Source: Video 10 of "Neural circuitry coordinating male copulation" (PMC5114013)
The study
The authors use split-GAL4 lines to pick out groups of doublesex (dsx)-expressing neurons in the abdominal ganglion of male Drosophila, and study their anatomy, their activity and their part in copulation.

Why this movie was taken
It is one of the recordings testing whether these neurons receive input from sensory neurons of the genitalia. The calcium sensor GCaMP6m (brighter when calcium rises) is expressed in dsx/Gad1 neurons, which are GABAergic. A live 1-3 day old male is fixed ventral side up with the ganglion exposed, and a fine steel pin on a micromanipulator is used to touch the genitalia. Upper panel: two-photon image of GCaMP6m in dsx/Gad1 neuropil of the abdominal ganglion, taken at 4.34 Hz. Lower panel: simultaneous camera view (4.07 Hz) of the abdomen, lit by the 910 nm imaging laser. Both panels are false coloured by brightness. * marks pin contact; the pin comes close before it first touches. Playback is 5x actual speed. No clock or scale bar is visible in the first and last frames.

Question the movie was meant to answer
Does GCaMP6m signal in dsx/Gad1 neuropil change when the genitalia are touched, and if so where and when?

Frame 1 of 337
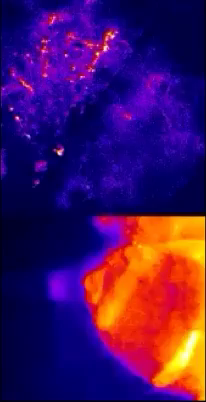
The abdominal ganglion, at the rear of the fly's ventral nerve cord, contains the circuits that operate the male genitalia. Its dsx/Gad1 neurons release GABA, so they can restrain their targets, and related work places them in a sex-specific copulation circuit with motor neurons and mechanosensory neurons. In other work each bristle of the male genitalia is innervated by a mechanosensory neuron, and a set of these cells is cholinergic and projects to the abdominal ganglion [PMC9007984]. When something bends the bristles, those neurons should fire. If that drive reaches dsx/Gad1 cells, directly or through interneurons, depolarization should open calcium channels and GCaMP6m should brighten within a fraction of a second to a second, then fade over seconds. The pin stands in for the touch a male would get from a partner.

For now the neuropil appears to be at baseline: one side of the arbor has bright beads and short strings, probably varicosities or thicker neurites rich in sensor, over dim, diffuse fine processes, while the other side is weaker throughout. One frame cannot separate resting calcium from sensor amount, and a tilted focal plane could explain the asymmetry. The abdomen's tip is exposed and no contact is marked. A faint block beside it has no shaft and cannot be identified, so this frame serves as a provisional pre-touch reference.

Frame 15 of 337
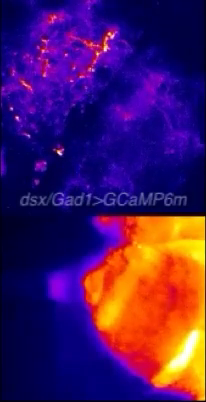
The dsx/Gad1 neurons stay at rest. The same varicosity-like beads and strings keep their brightness on the stronger side of the arbor, and the other side remains dim, with no rise spreading through either half. At five times actual speed this covers about 2.4 s, long enough for GCaMP6m to reveal a sizeable burst of calcium entry. Strong spontaneous bursting is therefore unlikely over this stretch, though weak or subthreshold activity could go unseen. A bead on the dimmer side softens slightly and a fine neurite near it becomes a little clearer, but changes this small could be focus or noise rather than calcium.

The genitalia and abdomen hold still, no contact is marked and no pin has come near, so the bristle sensory neurons have probably had no new mechanical drive. This strengthens the earlier reading of a pre-touch baseline.

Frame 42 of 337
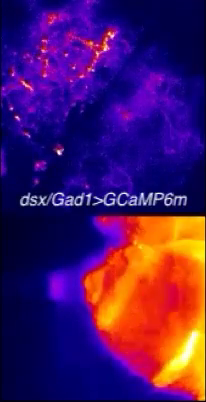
The dsx/Gad1 neurons remain at baseline, with no calcium transient in either half of the neuropil. The bright varicosity-like beads and branched strings keep their pattern on the stronger side, and the weaker side stays dim. Fine processes there sharpen and blur without a lasting rise, as expected from noise or slight tissue movement rather than a burst of calcium entry.

A flat signal does not prove these GABAergic cells are silent. Steady low-rate firing could hold calcium at a constant level, so they might still be releasing some GABA onto their targets; what is missing is a large, synchronous change in activity.

The genitalia show no clear deflection, no pin is near and no contact is marked. The longer quiet stretch, about 4.5 s, makes the baseline firmer for judging a touch response.

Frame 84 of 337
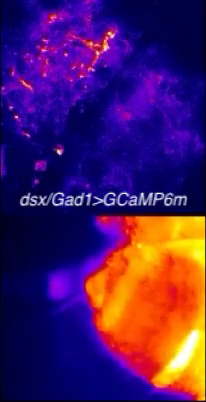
The dsx/Gad1 neurons may respond faintly as the pin comes close to the genitalia. A thin, straight shaft, very likely the pin, comes in beside the abdominal tip about 2 s into the interval and then stays there, with no contact marked.

About half a second to a second after the shaft appears, GCaMP6m brightens slightly in a curved strip and the string continuing below it on the stronger side, and still less on the weaker side. The rise is several times smaller than one would expect from strong drive, but it lasts for seconds and exceeds the baseline fluctuations, while the isolated beads at the arbor's far edge do not brighten. The pin may have brushed a bristle or displaced air, sending a few sensory spikes to these cells. The ganglion also jolts slightly as the shaft arrives, so a small focus change is an alternative.

The tissue at the tip shifts slightly and gradually, probably a slow change in posture, which could itself bend a few sensory endings. The approach is therefore not a perfectly silent control.

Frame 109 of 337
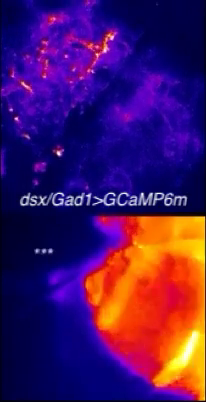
The mechanosensory neurons of the genitalia now get their first marked touch, but the dsx/Gad1 neurons have not visibly responded to it yet. Early in the interval the pin shifts until its dark shaft crosses the faint block and points at the abdominal tip. It holds there for 2-3 s without a contact mark, and the mark appears only at the end. The faint rise that accompanied the pin's arrival fades back to baseline over this time, while the varicosity-like beads and branched strings keep their brightness and the weaker half stays dim. Some fine processes look crisper in this last frame, but the change is too small to call a calcium rise.

The closer approach evokes nothing new, so whatever caused the earlier flicker was not sustained by a nearby pin alone. Contact is probably less than half a second old, and the tip shows no clear indentation, so few bristles may have been bent. Spikes need only milliseconds to reach the ganglion, but calcium build-up and GCaMP6m binding can take several hundred milliseconds. A flat signal now therefore cannot rule out sensory input; the next seconds are the real test.

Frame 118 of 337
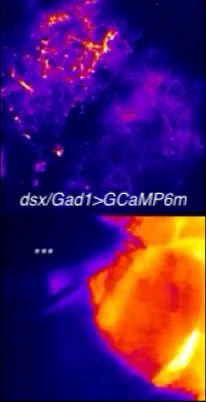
The dsx/Gad1 neurons now begin to respond, apparently in step with how far the pin deforms the genitalia. For a little over 1 s of marked contact their neuropil stays flat while the genital plates barely move. The plate beside the dark cleft is then visibly displaced, and GCaMP6m starts to rise slightly in both halves. About half a second later the abdominal tip is pushed inward. In that same frame GCaMP6m brightens clearly along branched strings and beads on the stronger side, including processes that were barely visible, and more weakly in a diffuse patch on the other side.

Bent bristles are probably driving sensory neurons that excite these GABAergic cells, directly or through interneurons. A small rise with small displacement and a larger one with indentation suggests that light contact recruits few sensory neurons, rather than a slow pathway. Beads at the arbor's far edge do not brighten and some dim, so the rise is regional. A focus shift from abdominal movement could contribute, although the main branches stay in place; whether the signal persists and then decays should help tell.

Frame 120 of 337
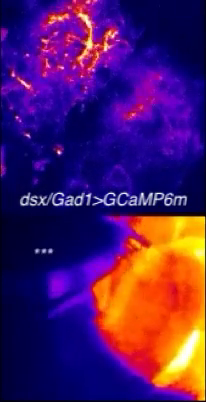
The dsx/Gad1 response grows and takes in more of the arbor, as expected if touch-driven input is depolarizing these GABAergic neurons strongly enough to open calcium channels. Over about a third of a second, a patch on the weaker side strengthens step by step into a defined streak. A thick, curved neurite on the stronger side then lights up within a single frame, and a second process appears at that half's outer edge. Signal in both halves suggests that genital input reaches dsx/Gad1 processes bilaterally, directly or through interneurons.

The genital plates shift mainly in the first step and then hold almost still under the pin, so the largest brightening comes after the movement, which fits the lag of calcium build-up and GCaMP6m binding. However, the push also moves the ganglion: in that first step the largest isolated bead at the far edge loses about half its peak brightness and its neighbours dim, too fast for falling calcium. The neurite's sudden sharpness could therefore be partly focus. The oblique branch joining it brightens too, though it stands out less against the brighter haze. Persistence and decay, once the far-edge beads recover, remain the key test.

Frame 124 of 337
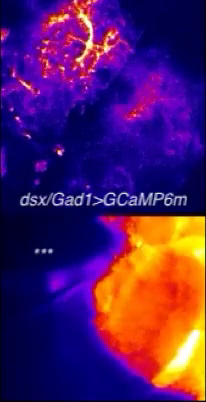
The dsx/Gad1 neurons hold and slightly extend the calcium rise while contact continues, for about another 0.7 s. The thick curved neurite and the branches joining it become a little brighter on the stronger side, and the process at that half's outer edge keeps strengthening. On the weaker side, the streak persists at nearly constant strength. Continued sensory input could maintain calcium entry, but GCaMP6m's slow decay could also carry the signal this long.

The genital region changes shape again midway: the small plate and dark cleft beside the tip are replaced by a closed, rounded contour, while the pin shifts only slightly. The pin may have displaced the plates, or the male's own muscles may have moved them. This brings no second surge in calcium.

The isolated far-edge beads regain most of their brightness over these frames, so the ganglion has largely returned toward its earlier focal plane, yet the curved neurite and streak stay bright. A brief movement artifact therefore becomes unlikely as the main cause. A lasting focus shift confined to the responding region remains possible until the signal is seen after release.

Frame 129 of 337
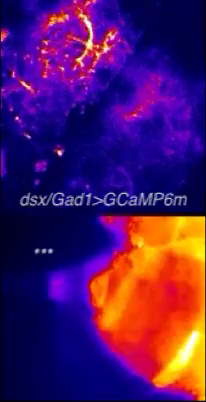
The dsx/Gad1 neurons keep most of their calcium signal as the genitalia are released, with only the start of a decline. The pin's shaft disappears in one step early in the interval; the genital plate then springs outward and the dark cleft reopens within about half a second, although the contact mark stays on. This recoil favours the pin, rather than the male's own muscles, as the cause of the earlier closed contour.

The thick curved neurite has lost only about a sixth of its rise half a second after release, while fine branches around it and the streak on the weaker side fade slightly. The bent bristles have probably sprung back, so sensory drive should be falling; GCaMP6m's slow unbinding or lingering circuit activity could carry the signal. Its survival through the recoil weakens the idea that indentation merely pushed this neurite into focus, though the ganglion could still be displaced. Further decay with the branches in place would settle this better.

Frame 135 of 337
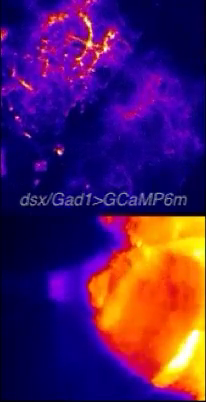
The dsx/Gad1 neurons are now recovering from the touch, as expected once the bent bristles stop driving them and pumps clear calcium from their processes. The contact mark disappears in the first step, and the genital plates then hold still. Over the next second, GCaMP6m fades gradually in both halves: the weaker side's streak loses strength, and on the stronger side the haze and fine processes around the curved neurite dim while the neurite itself thins but stays bright.

The branches keep their positions as they dim, and the isolated far-edge beads barely change, so falling calcium fits better than bleaching or a focus shift. This is the decay the earlier notes were waiting for, although a slow relaxation of the ganglion is not excluded.

The remaining signal about 1.5 s after release probably combines slow calcium clearance and sensor unbinding, perhaps with some lingering circuit activity; this decay cannot separate them.

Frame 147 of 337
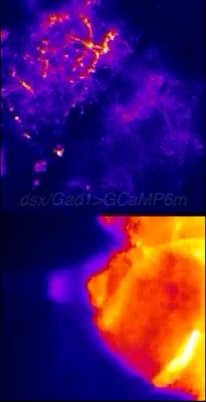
The dsx/Gad1 neurons continue toward rest, with calcium falling slowly and unevenly across the arbor. Over about 2 s, the thick curved neurite dims in steps, its upper stretch breaking into a thinner, beaded line late in the interval. The weaker side's streak softens into a diffuse patch. The far-edge beads hold their brightness, so general bleaching is an unlikely cause.

The genital plates stay still and no pin contact is marked, so bristle neurons have probably received no new drive. The curved neurite has lost about half of its rise 2-3 s after release and remains visible at 3.5 s. In other work, calcium leaves related GCaMP6 sensors at about 1-5 per second near room temperature [PMC5138832], so slow calcium clearance or lingering circuit activity probably contributes.

The oblique branch joining the curved neurite stands out more clearly as that neurite and the haze fade, but it is itself dimming slightly. It therefore takes part in the recovery, and its clearer outline is contrast rather than evidence of refocusing.

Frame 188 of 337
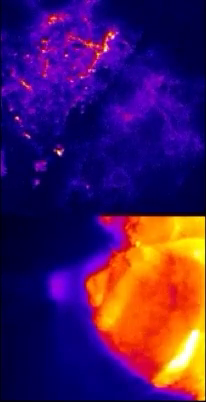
The dsx/Gad1 neurons are now almost back to rest, as expected if calcium is slowly cleared once touch-driven input has ended. Over about 7 s, the upper stretch of the curved neurite shrinks to a faint beaded line and then sinks into the haze, about 8-9 s after release. The process at the outer edge of the same half fades on a similar course. The oblique branch and its neighbours settle at roughly the pre-touch pattern, while the weaker side's streak fades to a dim patch.

The far-edge beads barely change and no pin contact is marked, so bleaching or a new stimulus explains this poorly. The decline is roughly exponential with a time constant near 3 s, slower than expected from sensor unbinding alone; slow clearance, lingering circuit activity, or both probably contribute.

A fine, thread-like neurite on the weaker side becomes slightly clearer as the haze around it fades. Falling background calcium could unmask it, but so could the ganglion settling back in focus. A repeat touch evoking the same branches would better support a genuine sensory response.

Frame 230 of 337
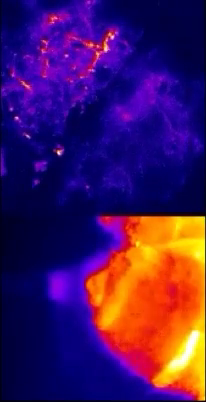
The dsx/Gad1 neurons have settled at a steady resting level, with no new calcium transient over about 7 s. The oblique branch and the varicosity-like beads keep their brightness, and the curved neurite that carried the touch response does not relight. With the genitalia still and no contact marked, the bristle neurons have probably had no new drive. This quiet also makes it less likely that the earlier rise was one of a series of frequent spontaneous bursts.

The dim patch on the weaker side barely fades further, so much of it is probably resting GCaMP6m fluorescence rather than a remnant of the response. The thread-like neurite beside it stays visible and sharpens slightly although the haze hardly falls, which leans toward a small focus change rather than calcium.

About 17 s after release, the ganglion thus offers a second baseline from which a repeat touch could be judged.

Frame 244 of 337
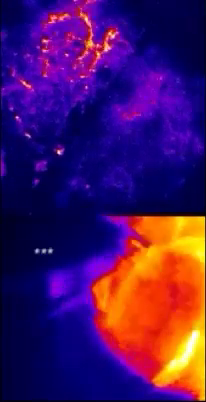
The dsx/Gad1 neurons respond to a second touch, and largely through the same processes as before. They stay at rest as the pin approaches and at the first marked contact. A third of a second later, when the genital plate has been only slightly displaced, GCaMP6m is just above baseline. The plate is then pushed inward and the cuticle alongside folds; in that frame, about half a second after the contact mark, the thick curved neurite and the weaker side's streak brighten clearly. This recurrence makes a chance spontaneous burst unlikely and supports bristle neurons driving these GABAergic cells, directly or through interneurons, with a response that grows as the genitalia are deformed.

The repeat does not exclude movement, since an equal push could shift the ganglion equally. The weaker side's thread-like neurite becomes harder to see, so focus may have changed somewhat, although most far-edge beads hold position. The oblique branch brightens a little but is partly masked by the haze around it. The first response's slow decay, long after the plates recoiled, remains the better evidence for calcium; a similar decay here would strengthen it.

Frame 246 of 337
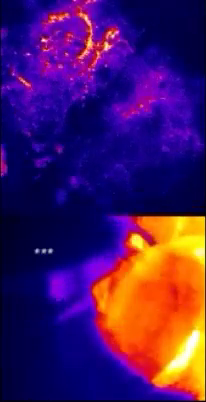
The dsx/Gad1 neurons keep their touch response under continued contact, but the ganglion itself seems to move, more strongly than in the first touch. For one step almost nothing changes. Then, within a single frame, the genital plate beside the dark cleft bulges into a rounded, brighter lobe and the neuropil changes with it. The curved neurite extends into a longer hook and the weaker side's streak lengthens, consistent with touch-driven calcium entry spreading along these processes.

In that same step, however, the isolated far-edge beads nearly vanish and soft, out-of-focus spots appear near them. Calcium does not usually fall that fast in GCaMP6m, so the deforming abdomen, or the male's own muscles, has probably shifted the ganglion through the focal plane. The added brightness here therefore cannot be credited to calcium alone. The stronger test is whether the curved neurite and streak stay bright, then decay slowly, once the far-edge beads return to focus.

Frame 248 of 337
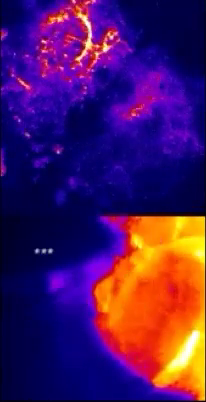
The dsx/Gad1 neurons raise their calcium signal further, while the ganglion only starts to move back toward its earlier focal plane. In one step, the pin's sharp shaft is lost from beside the abdominal tip, the dark cleft closes and the bulging lobe flattens. In that step the curved neurite becomes thicker and brighter, a side branch inside its arc sharpens, the process at that half's outer edge strengthens and the weaker side's streak intensifies. Everything then holds nearly still.

The isolated far-edge beads become faintly visible again but stay far below their resting brightness, and soft, out-of-focus spots remain near them. The ganglion is therefore still displaced, so this frame cannot yet pass the test set earlier. The extra brightness could come from refocusing of these processes, from continued calcium entry, or from both.

The contact mark stays on and the faint block beside the tip is still partly covered, so the pin has probably moved rather than left. Slow decay is still to be shown.

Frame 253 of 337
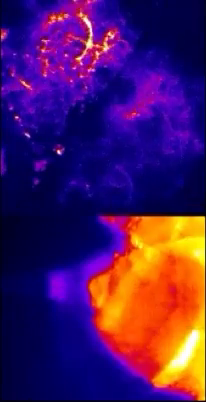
The dsx/Gad1 neurons start to recover as the second touch ends, much as they did after the first. In the first step the contact mark goes off, the genital plate springs outward and the faint block beside the tip is fully uncovered, so the pin has left.

In the same step the isolated far-edge beads sharpen and the soft, out-of-focus spots disappear, so the ganglion has largely returned to its focal plane. The curved neurite nonetheless is as bright as at any time in the movie, then thins slightly over the next 0.7 s. This passes the first half of the test set earlier: the response survives refocusing. The weaker side's streak shortens and its haze fades, while the far-edge beads hold or brighten. A signal that survives refocusing and then falls regionally fits calcium clearance and GCaMP6m unbinding better than displacement alone, although residual settling may still contribute. The decay is only beginning.

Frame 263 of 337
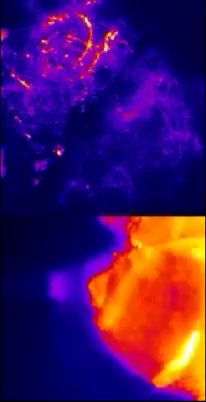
The dsx/Gad1 neurons continue to recover from the second touch, and this fade passes the remaining half of the test: the signal declines gradually after the abrupt mechanical release. Over about 1.7 s, the curved neurite dims and thins in small steps, losing about half of its rise by 2 s after release, and fine processes around it weaken. The weaker side's streak loses its beaded core and becomes a diffuse patch. The genital plate and dark cleft change little, the cuticle behind them relaxes only slightly, and no contact is marked, so the fading does not track any large movement. Calcium clearance and GCaMP6m unbinding probably explain most of it, as after the first touch.

The oblique branch again stands out as the curved neurite fades, but its own brightness falls, so this is lower haze rather than an opposite change. Some far-edge beads dim slightly, so slow settling of the ganglion may still contribute. The curved neurite remains above its pre-touch level, so recovery is incomplete.

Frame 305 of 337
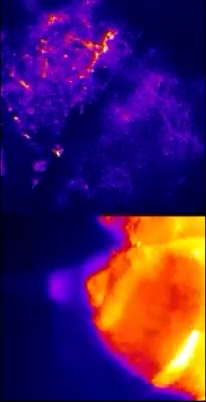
The dsx/Gad1 neurons return almost to rest after the second touch, repeating the slow recovery that followed the first. Over about 7 s, the curved neurite thins to a beaded line and its upper stretch sinks into the haze about 6-7 s after release, while the weaker side's streak fades to a dim patch. The process at the outer edge of the stronger half fades too. The genitalia hold still with no contact marked, so bristle neurons have probably received no new drive. A decline with a time constant of 2-3 s again suggests that slow calcium clearance or lingering circuit activity adds to GCaMP6m unbinding.

The oblique branch and a side branch joining it stand out as the curved neurite fades, which the falling haze largely explains because the oblique branch keeps a constant brightness. One far-edge bead brightens midway, so slight refocusing may also occur. Loss of haze and signal in both halves favours real recovery. Two touches have now evoked similar rises and slow decays, consistent with genital sensory input reaching these GABAergic neurons.

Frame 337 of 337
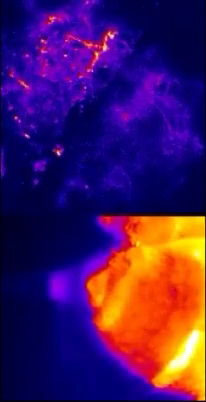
The dsx/Gad1 neurons have settled back at rest, with no new calcium transient over about 5 s. About 15 s after the second release, the oblique branch and varicosity-like beads hold steady and the curved neurite does not relight. The thread-like neurite and dim patch on the weaker side remain, much as they did before the second touch. The genitalia hold still with no contact marked. This return to the same resting pattern argues against lasting damage, large bleaching or a permanent shift of the ganglion.

Across the movie, these GABAergic neurons showed at most a faint rise during the first approach, stayed flat at lightest contact, brightened in both halves of the neuropil when the genitalia were deformed, and recovered over 7-9 s. This supports genital mechanosensory input, probably from bristle neurons, though the route could be direct or through interneurons. Without a calcium-insensitive reference signal, movement cannot be excluded as part of the rise. What their GABA does to copulation motor neurons is not tested here.

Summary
In the male abdominal ganglion, GABAergic dsx/Gad1 neurons probably receive touch signals from the genitalia, directly or through interneurons. Sensory excitation would open their calcium channels and brighten GCaMP6m. Times take one video frame as about 0.17 s.

The neurons stayed near baseline for about 19 s, apart from a faint rise that began just after the pin first came close and faded before contact. They were flat for a little over 1 s of light marked contact, from about 18 s. The signal edged up as the genital plate was displaced and rose strongly at about 20 s, when the tip was pushed in. A curved neurite, fine branches and an outer-edge process brightened on one side, and a weaker streak on the other. The signal outlasted release at about 21 s, halved in 2-3 s and was near rest by 31 s. A second touch, at about 40-41 s, evoked the same processes, and they were nearly at rest by 51 s. The arbor then stayed quiet until the end, at about 56 s. The ganglion also shifted in focus during both touches, most during the second.

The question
Yes, signal changes with touch, but the movie answers only partly. It rises in both halves of the neuropil, most strongly in the curved neurite and its neighbours. The rise follows genital deformation in frames 115-124 and 242-249, with the lightest contact (frames 108-114) evoking nothing visible. The first approach brought a rise of only a few percent of the full response (frames 61-94), the second none. The signal decays over 7-9 s (frames 126-188 and 249-305). The repeat, persistence after refocusing, and fading after the genitalia had recoiled favour calcium.

Movement is the main limit: far-edge beads lose brightness abruptly at frames 119-121 and nearly vanish at frame 246, but they recover while the response is still near its peak. With one animal, two touches and no calcium-insensitive reference, the movie shows neither the response's true size nor which sensory neurons cause it.

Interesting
1. The response grows with deformation and is absent at the lightest contact. The neurons may need many bristles bent together, or input from receptors that sense cuticle strain. The faint rise on first approach hints that weak stimuli sometimes get through. Confidence is moderate for the difference and low for the cause, because force was not measured. Graded force, with single sensory classes silenced, would test this.

2. Calcium rises in some processes while most far-edge beads do not brighten. Input may reach only certain branches, or the line may include cell types that do not receive touch. Confidence is low to moderate, given the focus shifts. Volumetric imaging with a red reference protein, plus single-cell labelling, could separate these.

3. The signal decays with a time constant of 2-3.5 s in the curved neurite and takes 7-9 s to disappear, slower than calcium leaves related GCaMP6 sensors in vitro (about 1-5 per second near room temperature) [PMC5138832]. A brief touch might therefore prolong inhibition of targets such as copulation motor neurons. Confidence is moderate for persistence and low for function, since slow calcium clearance or refocusing could produce it. Voltage recording, or recording inhibitory currents in motor neurons after a brief touch, would test this.

